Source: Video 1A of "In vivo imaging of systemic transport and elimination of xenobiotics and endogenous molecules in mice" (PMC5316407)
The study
The authors set up two-photon microscopy of the intact liver, kidney and intestine of living, anaesthetised mice, to follow how compounds move through these organs and their sub-compartments.

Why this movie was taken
It is part of the basic description of the liver, without an injected test compound mentioned. The mouse is an mT/mG reporter, in which all cells carry membrane-targeted tandem dimer Tomato (red); the label is used to see hepatocyte membranes and trafficking vesicles. In the liver, hepatocytes lie in sheets along the blood sinusoids. Excitation 800 nm, 40× water objective, exposed left liver lobe; raw data without registration or de-shaking. Single panel, one colour, no structures labelled. The printed clock runs from 0 to 14 min over 57 frames (about 15 s apart if evenly spaced). Scale bar 20 µm.

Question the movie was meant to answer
Can vesicles be seen in hepatocytes of the living liver, and if so, where are they and how do they behave over time?

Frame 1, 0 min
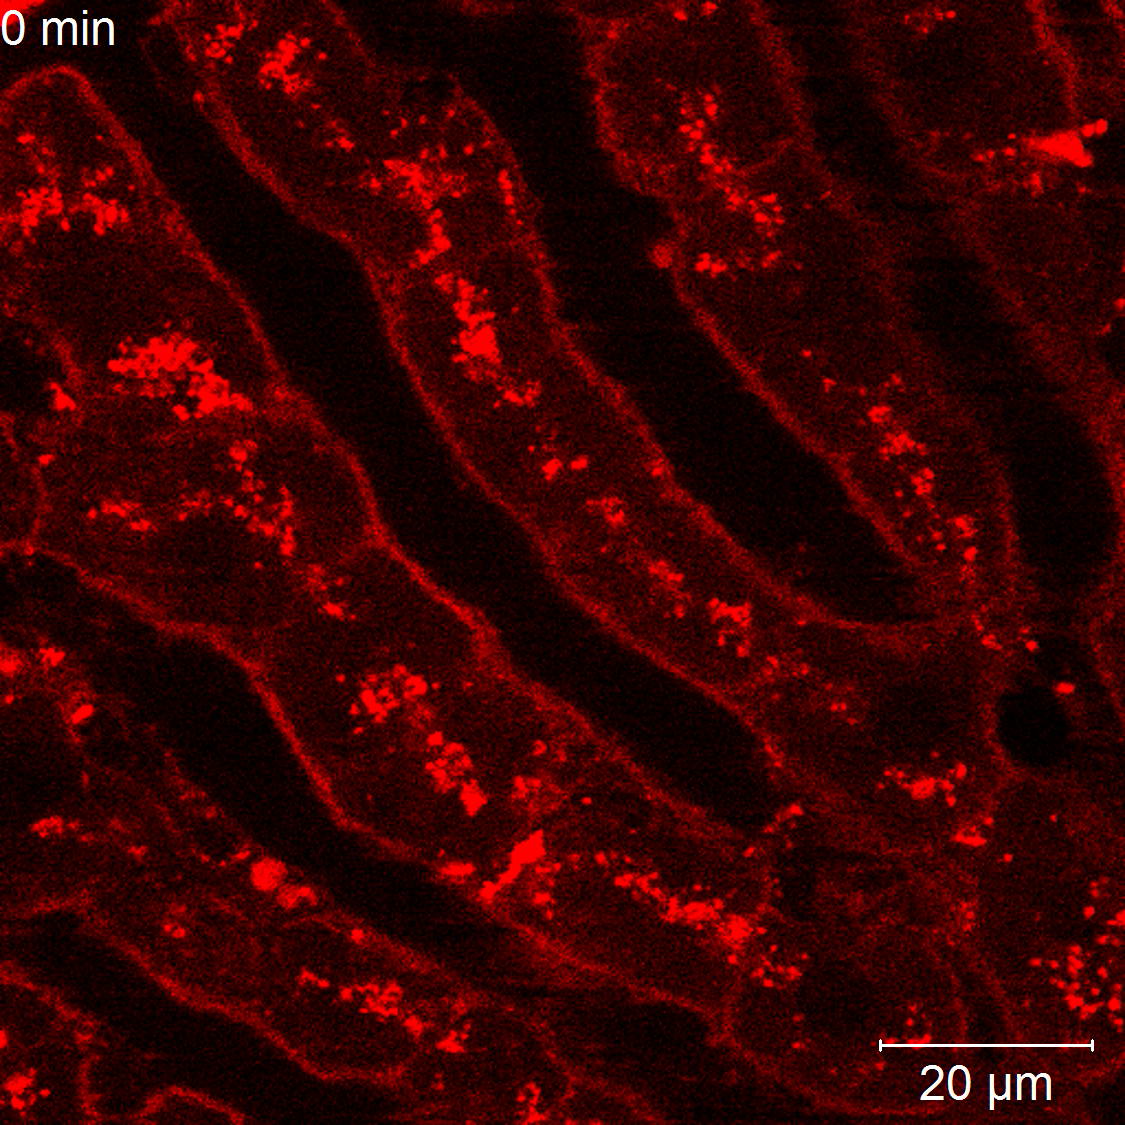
Hepatocytes in this living liver stand in plates about one cell thick, between sinusoids that bring blood to both faces. They take up solutes and proteins at the sinusoidal membrane and secrete bile into canaliculi, the narrow channels sealed between neighbouring hepatocytes. Vesicles link these two poles: endosomes sort internalised membrane for recycling, for transcytosis to the canaliculus, or for degradation in lysosomes, which in hepatocytes typically gather near the canaliculi. Membrane-targeted tdTomato enters this traffic with the membrane it is anchored to, so the movie can test where vesicles reside and whether they move over minutes, without an injected tracer.

At the start, the plates are intact and the sinusoids open: tdTomato outlines the blood-facing borders, while the unlabelled plasma leaves the lumens dark. The hepatocytes already hold many bright puncta, concentrated in clusters and chains along the plate midline and sparse beneath the sinusoidal membrane. This polarised arrangement suggests a pericanalicular pool, probably late endosomes and lysosomes, although no canalicular or organelle marker confirms it. The puncta may not shine with tdTomato alone: in the LysM reporter mouse of the same study, hepatocyte puncta carry about five times more eGFP-channel signal, relative to tdTomato, than cell borders do, so lysosomal autofluorescence probably contributes. A few larger, solid bodies at plate edges may instead belong to Kupffer or stellate cells. One frame cannot show whether any vesicles are moving.

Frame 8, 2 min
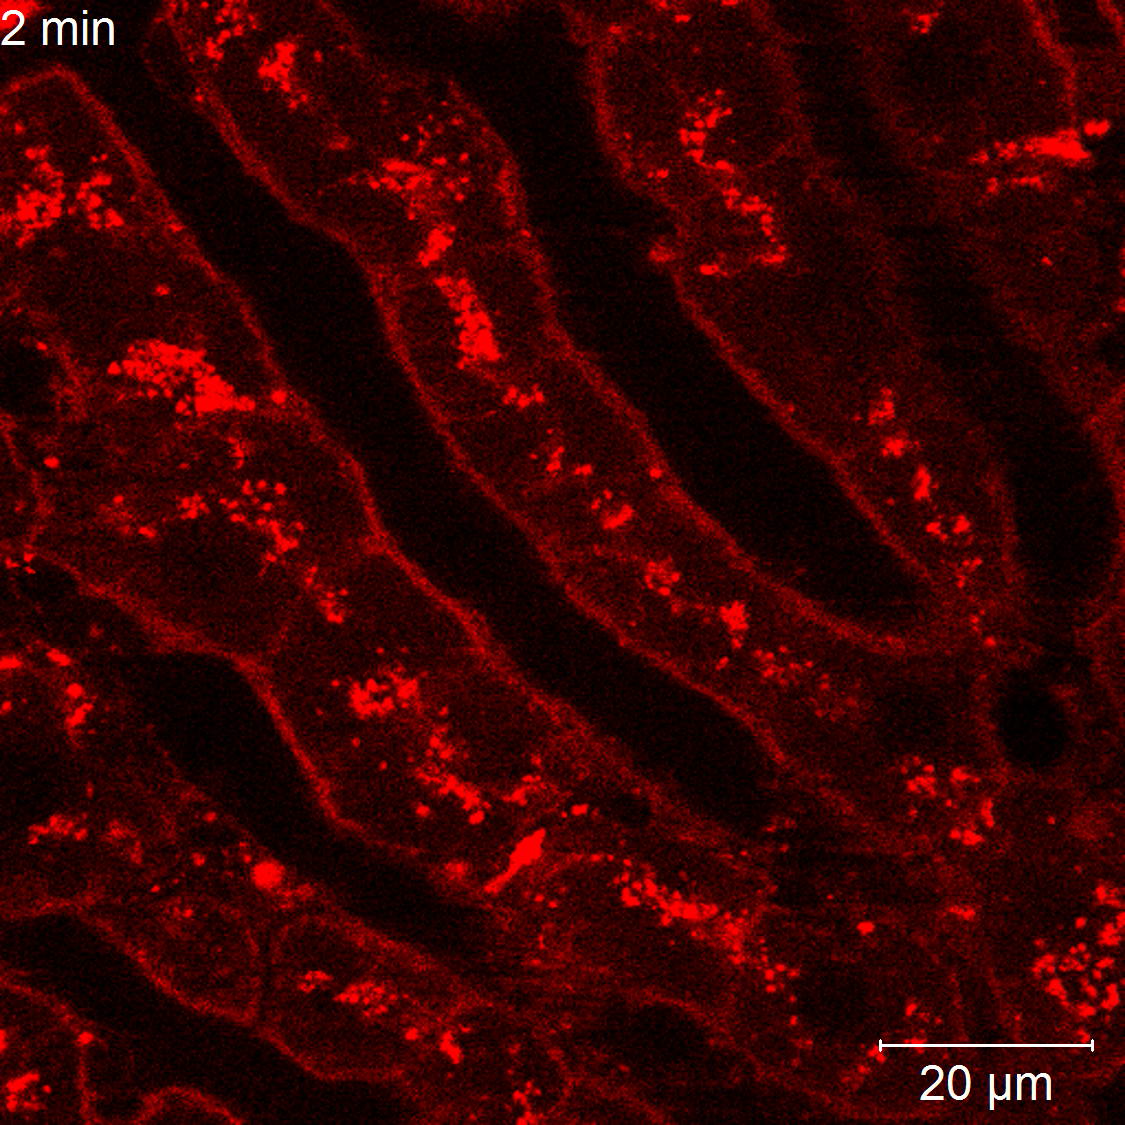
The hepatocytes keep their pericanalicular vesicle pool in place while its members shift. Over these two minutes the clusters and chains stay along the plate midlines, yet puncta within them regroup by a micrometre or so, and no stream to or from the sinusoidal membrane is evident. That suggests most of these organelles are held near the canaliculus and only jostle locally. In hepatocytes, microtubules carry endosomes toward this pole but do not reach the canalicular membrane, and cargo passes to a pericanalicular actin system (PMC4582071), which could help explain the retention.

The focal plane also shifted: a border between hepatocytes came into view in one plate as nearby sinusoid edges blurred, so a punctum's appearance or loss cannot be read as fusion or transport. Motor-driven runs, often near 1 µm/s, would also be missed at this sampling. The solid elongated body at a plate edge keeps its shape while puncta around it change, which supports something other than a vesicle cluster.

On the blood side, a round body bulging from one sinusoidal border brightens within the first minute and then fades to a faint bulge, with brief recoveries, all at the same site. That fits a fixed object moving in and out of focus.

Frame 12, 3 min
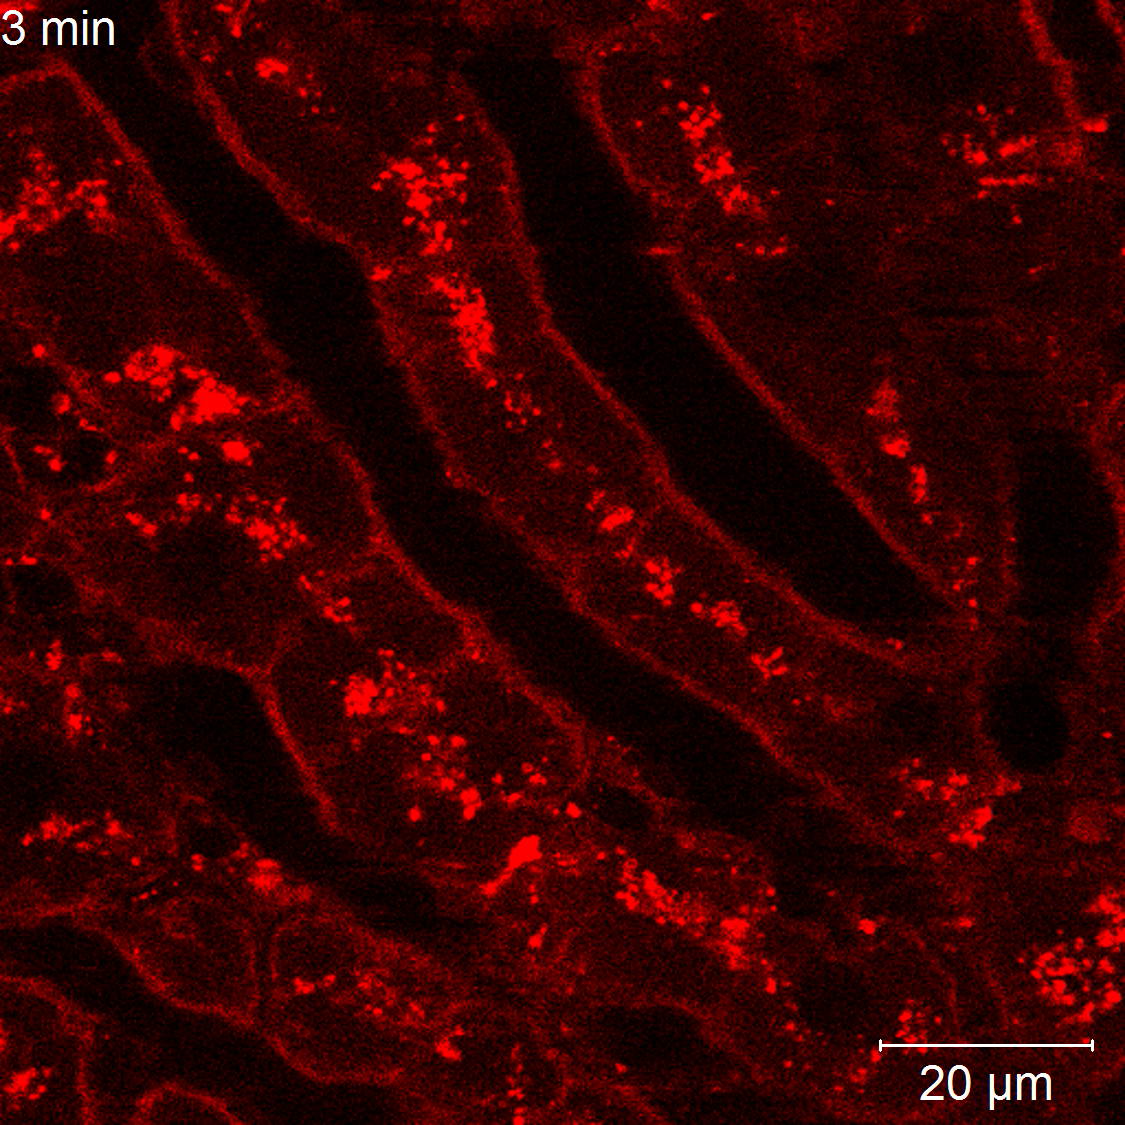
The hepatocytes keep their vesicle pools pericanalicular, and this minute suggests the pools extend through depth. The tissue moved through the focal plane, mostly late in the interval: one sinusoid gave way to hepatocyte cytoplasm, and new cell borders came into view. Yet the midline clusters in neighbouring plates are still there in this different section, as expected if the organelles line a branching canaliculus. One large cluster now lies beside a newly visible border between two hepatocytes, which fits a pool facing a shared canaliculus, though the lumen itself is unmarked.

Within the pools, puncta rearrange over about a micrometre, and that cluster looks looser. A small aggregate near it became brighter early on and then stayed in place, while a punctum at the sinusoidal border persisted before disappearing as the focus changed. Neither shows fusion, secretion or transport between the poles, since organelles leaving or entering the plane would look the same.

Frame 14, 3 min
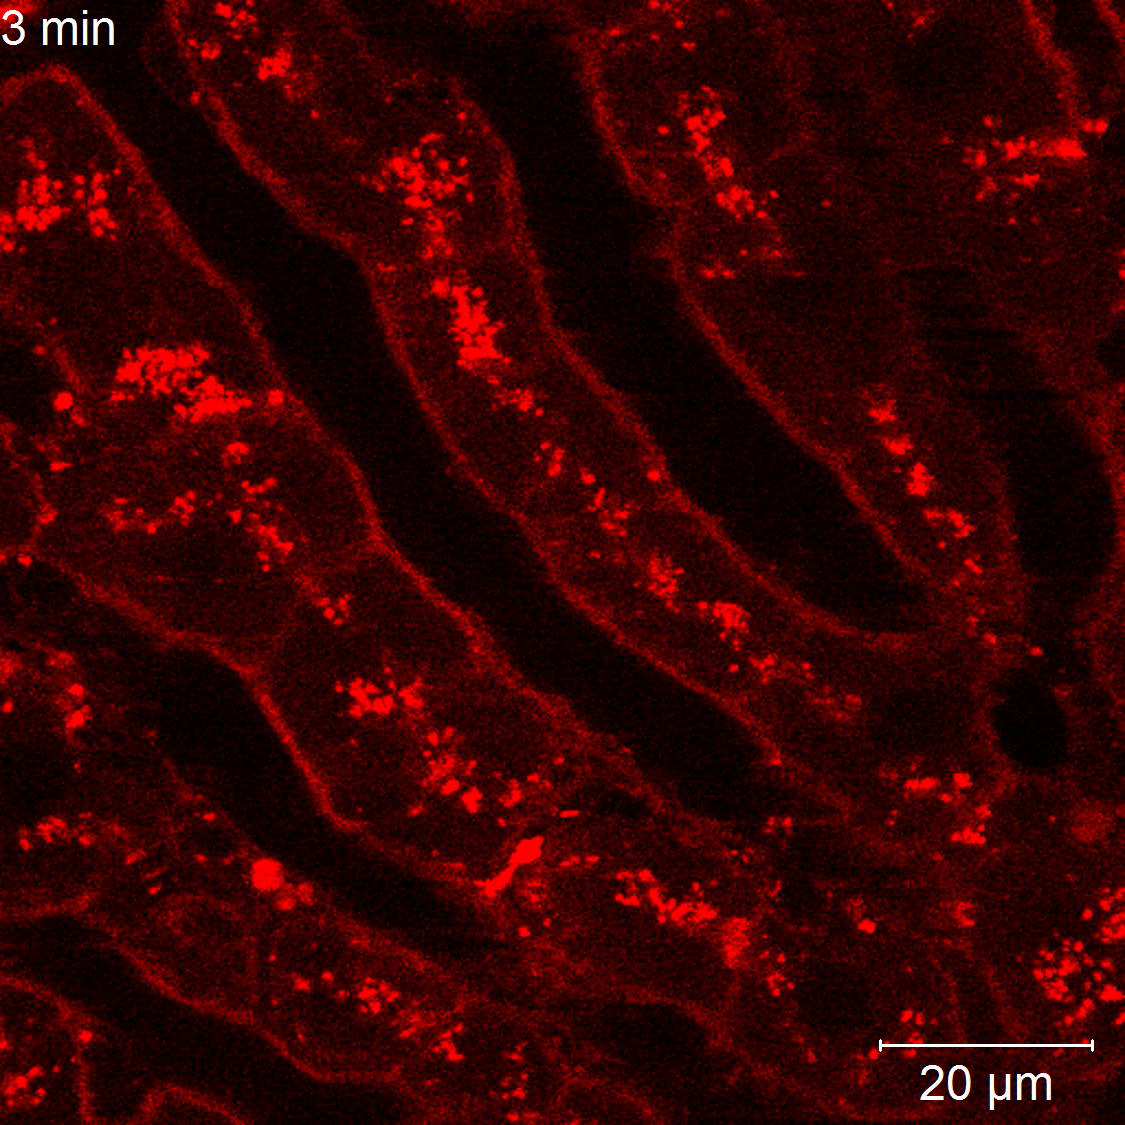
The hepatocytes hold their vesicle pools in place, and most of the change in this half minute comes from the tissue moving through focus. Little differs at first. Then plate edges sharpen, the sinusoid lost earlier reopens beside the rightmost plate, and the border beside the large cluster fades, as if the tissue slid back toward its earlier plane. Breathing or slow relaxation of the lobe probably drives this.

The large cluster now resolves into many submicrometre puncta where two compact clumps had been, and a hazy pool farther along the same plate does likewise. These pools are thus crowds of separate small organelles, not a few large ones. Because this happens with the refocusing, it is not evidence of dispersal or fission, and the loosening I noted earlier may also have been a change of section. The small aggregate near the large cluster shrinks and a punctum shows at the sinusoidal border, possibly the one lost before; neither demonstrates transport. Midline chains persist throughout, supporting pericanalicular retention.

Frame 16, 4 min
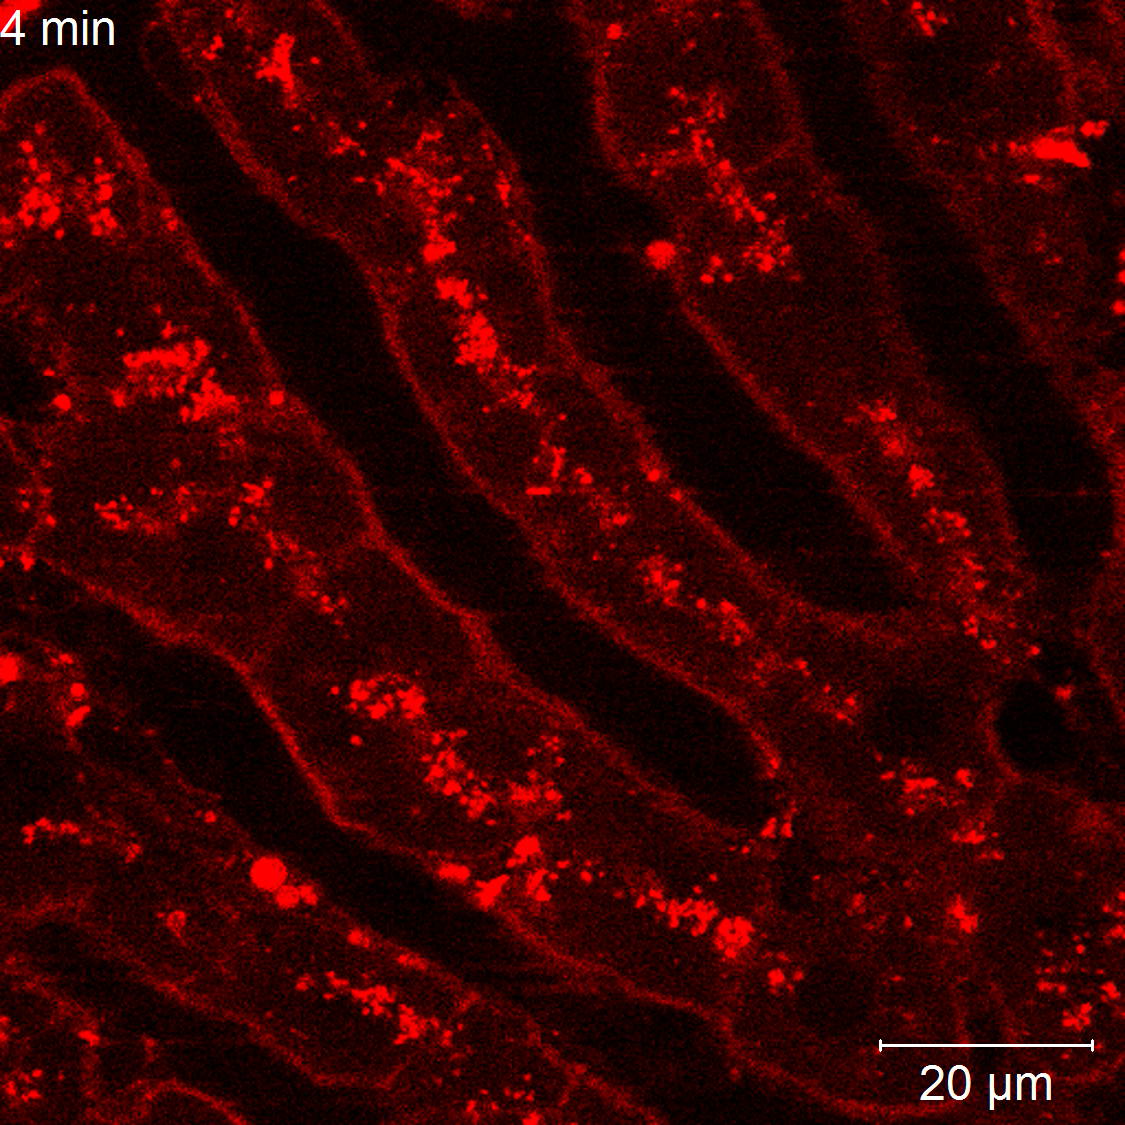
The hepatocytes still keep their vesicle pools along the plate midlines as the tissue drifts further through focus: the sinusoid beside the rightmost plate opens into a continuous channel and borders between hepatocytes sharpen in the neighbouring plate. Puncta regroup locally, with no stream toward either pole, so this half minute again supports retention.

On the blood side, the round body at a sinusoidal border, which was bright in the first minute and lost by 3 min, returns within one scan at the same site. It is nearly 3 µm across, bulges into the lumen and then stays put. It is much larger than the pericanalicular puncta and does not travel from them. Since every cell carries the reporter, it could be a platelet that stuck there or part of a Kupffer or stellate cell. Its return to one exact site, together with the rest of the section, favours refocusing on an attached object over an arrival.

The solid elongated body at a plate edge now appears as separate pieces, so its constant shape, which I used earlier, no longer holds; an irregular non-parenchymal cell cut at changing depth, or one moving, would fit.

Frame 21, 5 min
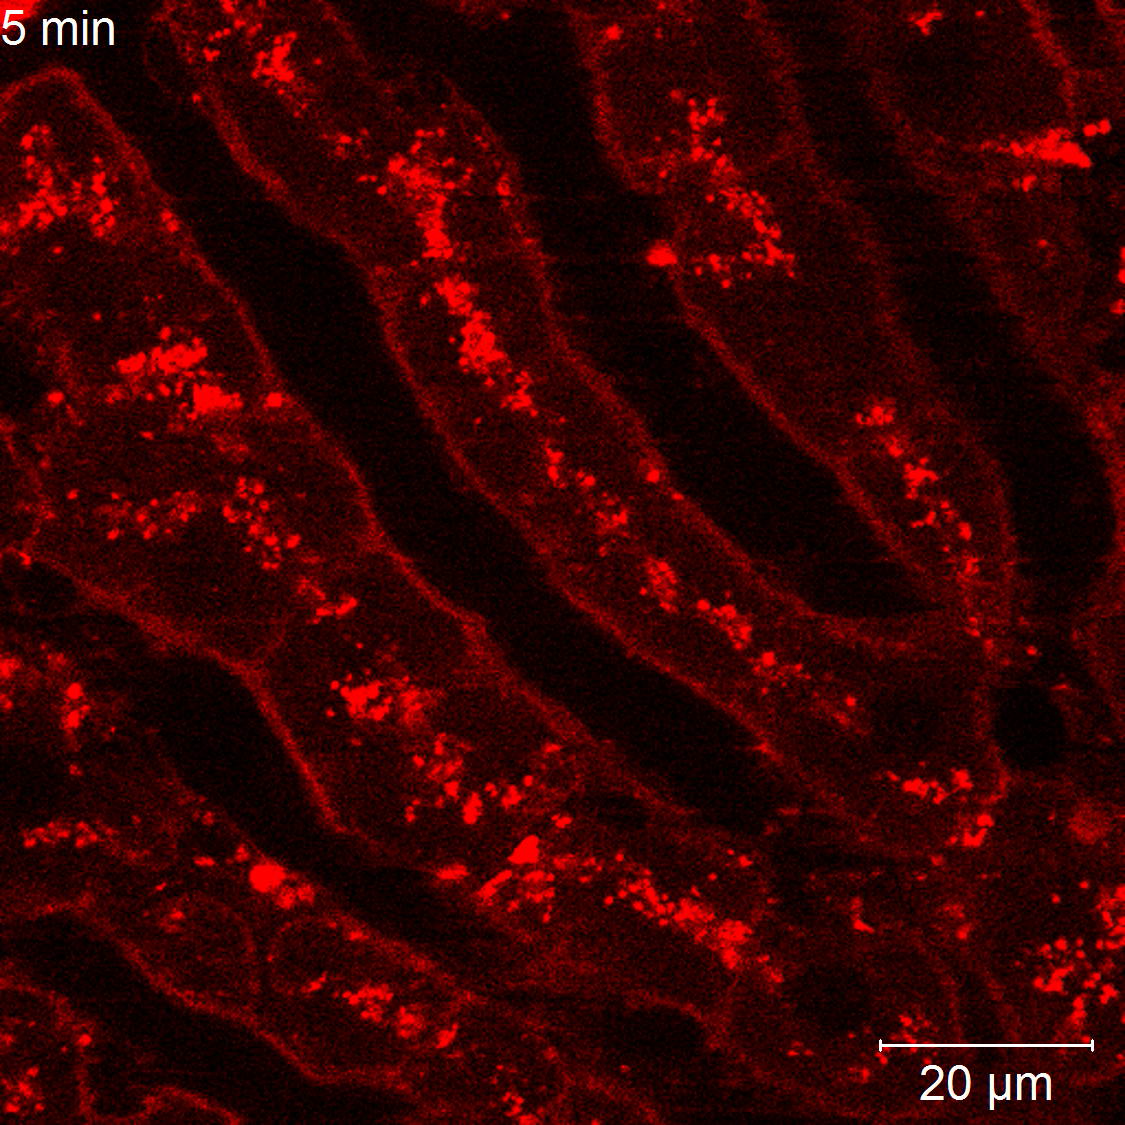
The hepatocytes keep their vesicle pools along the plate midlines while the tissue rocks through focus rather than drifting one way: sections shift, partly return, then shift again, ending with one sinusoid reaching farther between two plates. The large cluster once more looks like two compact clumps, which strengthens the view that its earlier loosening was a change of section. A pool at the far end of the field fills with puncta within about half a minute, but neighbouring structures change too, so it probably entered the plane rather than formed. Puncta still regroup locally, with no visible stream to either pole.

The round body on the sinusoidal border dims and shrinks by about a third, then recovers at the same spot, which fits an attached structure moving through focus. The elongated body's pieces also reshape in place. In one plate, paired rounded contours return that were also in view at 2–3 min. They curve toward each other across a narrow gap and run into the sinusoidal membrane, so they are probably the facing borders of two neighbouring hepatocytes rather than nuclear envelopes.

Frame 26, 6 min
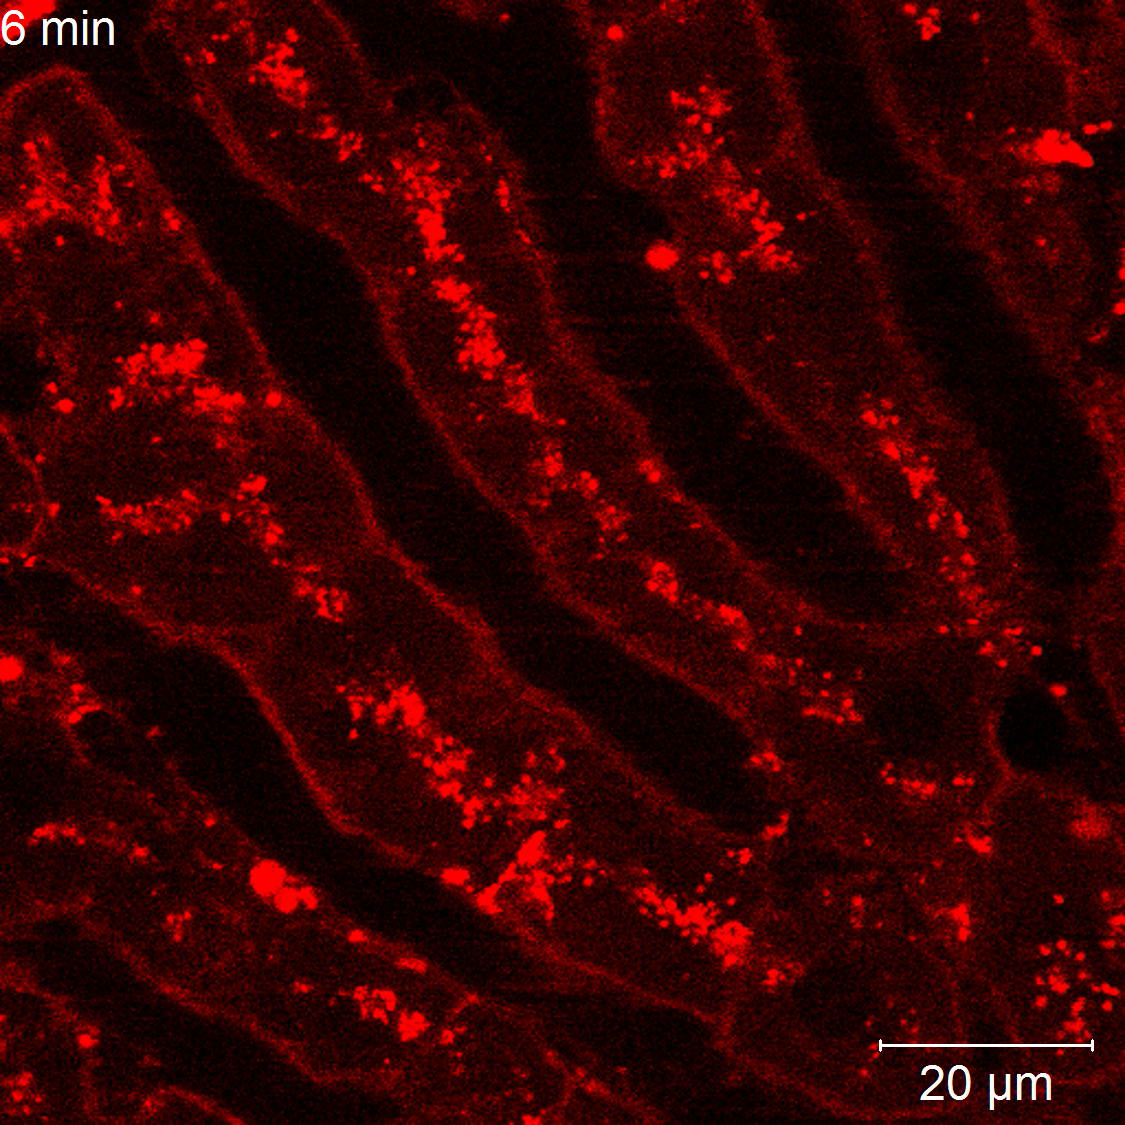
The hepatocytes keep their vesicle pools beside the plate midlines for another minute, and these pools look increasingly like one extended system. In the broad central plate, separate clusters line up into an almost continuous oblique chain of puncta. A similar alignment appeared briefly early in the minute, loosened, then returned as sinusoid borders shifted, so the tissue probably rocked into a section running along a canaliculus. Puncta regroup within the chain, but none can be followed toward either pole.

Where this plate meets a sinusoid, a bright body with a thin arm stays anchored while its outline changes, ending as a branched, roughly triangular shape. The sinusoid beside it also extends farther, so much of this is a change of section. The branching and blood-side position fit a stellate or Kupffer cell better than a hepatocyte vesicle, though slow process movement cannot be excluded.

The round body on another sinusoidal border dims, then recovers in place, still favouring attachment. In the same sinusoid, one or two bright specks under a micrometre wide now sit within the lumen and are seen there scan after scan. Something slows or holds them against the blood, perhaps as parts of an adherent blood cell or platelets. The facing hepatocyte borders fade again, as the section changes.

